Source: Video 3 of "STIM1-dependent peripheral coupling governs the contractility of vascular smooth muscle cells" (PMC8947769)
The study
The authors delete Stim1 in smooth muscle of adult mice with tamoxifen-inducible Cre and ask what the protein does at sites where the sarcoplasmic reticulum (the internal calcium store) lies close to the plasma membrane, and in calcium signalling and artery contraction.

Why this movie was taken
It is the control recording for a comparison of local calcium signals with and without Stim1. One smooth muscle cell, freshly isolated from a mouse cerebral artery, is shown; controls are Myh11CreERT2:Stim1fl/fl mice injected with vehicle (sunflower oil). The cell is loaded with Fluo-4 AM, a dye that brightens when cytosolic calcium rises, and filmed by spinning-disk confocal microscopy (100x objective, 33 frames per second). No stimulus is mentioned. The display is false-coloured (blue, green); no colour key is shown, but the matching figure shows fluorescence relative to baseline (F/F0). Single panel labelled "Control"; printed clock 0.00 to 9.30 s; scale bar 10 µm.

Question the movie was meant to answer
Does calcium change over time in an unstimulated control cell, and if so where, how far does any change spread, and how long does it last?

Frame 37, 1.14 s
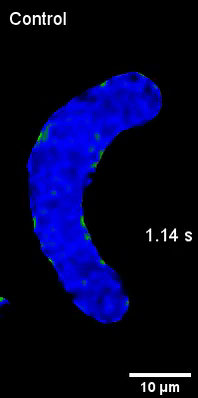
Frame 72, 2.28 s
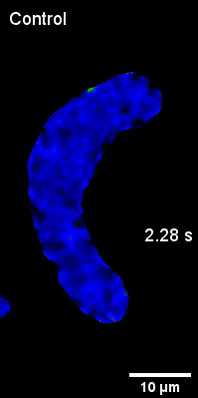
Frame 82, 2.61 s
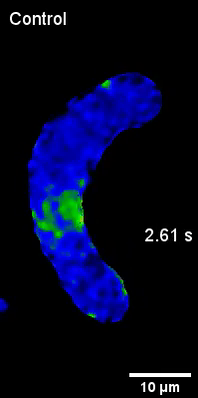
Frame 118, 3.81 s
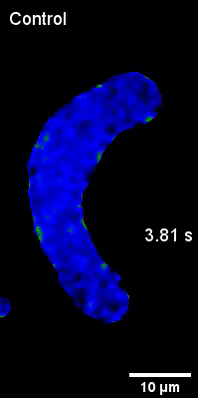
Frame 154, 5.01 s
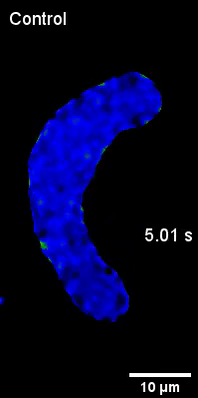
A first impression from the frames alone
A roughly 1-µm spot on the concave edge seems to flash throughout the recording, at the site of the strongest releases. Seen in frames: across the contact sheets, small raised spots fall at nearly the same concave-edge position at 0.24, 0.48, 0.99, 1.53, 3.15, 6.87, 8.01 and 9.30 s. By eye they agree within about 1 µm, and some reach just inside the margin. The notes followed edge spots from frame to frame, saw them shift, and favoured noise, but pooling the whole movie gives a different picture. Inference: a junctional ryanodine receptor cluster may often open alone and only sometimes recruit its neighbours, so small and large releases would share one site. A recurrent calcium entry site in the plasma membrane is an alternative. Dim pixels at a slight bend in the outline could also make noise recur here.

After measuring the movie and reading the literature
Flickering edge spot not shown to exceed noise
In one resting artery muscle cell, small spots at one place on the inner edge appear in 8 of 212 quiet frames, about as often as at similarly noisy places on the rim, although two real calcium releases peak at or near that place and a few spots slightly inside the edge are denser there than a noise model predicts.

Arterial smooth muscle cells release calcium in brief local sparks from ryanodine receptor clusters near their surface. The first reader proposed that one point on the concave edge of a resting control cell flashes throughout the recording, as if one cluster often opens alone and sometimes recruits its neighbours. No drug, raw fluorescence or F0 image is available, so no mechanism can be tested here. One cell was counted.

The spots are there. All eight listed frames have one within 0.9 µm of a common point. Of four large releases measured, one peaks about 0.4 µm from that point, one about 2 µm away and two elsewhere.

Their recurrence is not shown to be special. With large releases and their decays removed, spots occur within 1 µm in 8 of 212 frames. Positions matched for depth, brightness and noise average 6.9, and 37% do at least as well. Two other margin places have 19 and 23. In the last 126 quiet frames the site has two. On average the spots do not persist into neighbouring frames, whereas real releases do, although some look faintly present in two frames. Late in the movie green pixels are over a hundred times commoner in the outer 0.6 µm than deep inside. I infer noise amplified by a small baseline at the dim edge.

Several results point the other way. Some threshold and radius settings put nearby points in the top 4-5%. More seriously, spots over 1.2 µm inside the average outline are denser here than a cross-validated noise model predicts: 7 against 0.7, surviving correction at radii of 1 and 1.5 µm. That subset was chosen after looking, and the model's null is too narrow. The outline also bites in here: measured against each frame's own edge, four of the seven lie within 1.2 µm of it, compared with 3 of 40 elsewhere. Three, in frames 12, 129 and 284, remain inside. The last falls on the final frame, so it may be a spark just beginning.

The test is also weak: an added one-frame bump of about 0.6 F/F0 is found only a quarter of the time. Small openings are therefore possible, at about 15%.

The paper's Figure 6 shows what appears to be one of the large releases and reports population spark properties, without mentioning small recurrent flashes in the passages searched. Repeat firing at a site is already described in arterial muscle and heart. I conclude that most of the flicker is edge noise noticed beside a genuine release focus, about 75% likely.

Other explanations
1. Small openings at the ryanodine receptor cluster behind the large releases (about 15%). For: two of four measured releases peak at or near here; the deep-subset excess; spots in frames 12, 129 and 284. Against: ordinary total count, no mean persistence, only 2 spots in 126 late frames. Weak test: injected one-frame 1-µm bumps of ~0.59 F/F0 were found 24.5% of the time and ~0.98 F/F0 86% (approximate conversion). Mechanism untested.

2. Recurrent membrane calcium entry (about 3%). For: close to the membrane. Against: the same counts and kinetics. Untested with drugs.

3. Decay remnants of large releases (about 5% as main cause). Spots at frames 104-108 and 134-138 follow releases and were excluded; this cannot explain 98, 160 or 284.

4. A spark starting in frame 284 (separate, open): 27 px, 1.64 µm deep in its own outline, 3.3 SD, but the recording ends there.

The remaining ~2% is unassigned.

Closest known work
PMC2638024 (opened, passages) is nearest: rat retinal arteriole myocytes show isolated release events and summed oscillations at the same site, and two sparks at one site. Same: arterial muscle and repeat events of different size at a site. Differs: linescan with drug tests.

PMC3170618 (opened, passages): gerbil spiral modiolar artery, 2.6 sparks per second per site; full sparks.

PMC10205181 (opened, passages): rat right ventricular myocytes, recurring spark sites between RyR2 clusters, read as triggered saltatory recruitment.

PMC6930021 (opened by keyword): no passage on frequent discharge found.

PMC3974850 (abstract only): sparklets in bladder muscle.

Left as new if true: only sub-spark flashes between full sparks at one site in a mouse cerebral artery cell; not shown here.

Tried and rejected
A fixed-depth control at 1.6 µm put the site in the top 2%, but the site is 1.25 µm deep and spot rate falls steeply with depth; at matched depth 1.25 µm 23% of controls equal it, at 1.47 µm 8.8%. Plain-SD matching could absorb real events, so lower-side noise was used. Contour rank 93 of 109 is for a segment ~1.3 µm away and is not used as main evidence. Unthresholded skewness was ordinary: 13-16% of depth-matched pixels as high. Deep-subset clustering: partly removed by using each frame's own outline. No identical repeated frames. Mean blue level falls late, about 185 to 118-135, so late frames were also tested alone.

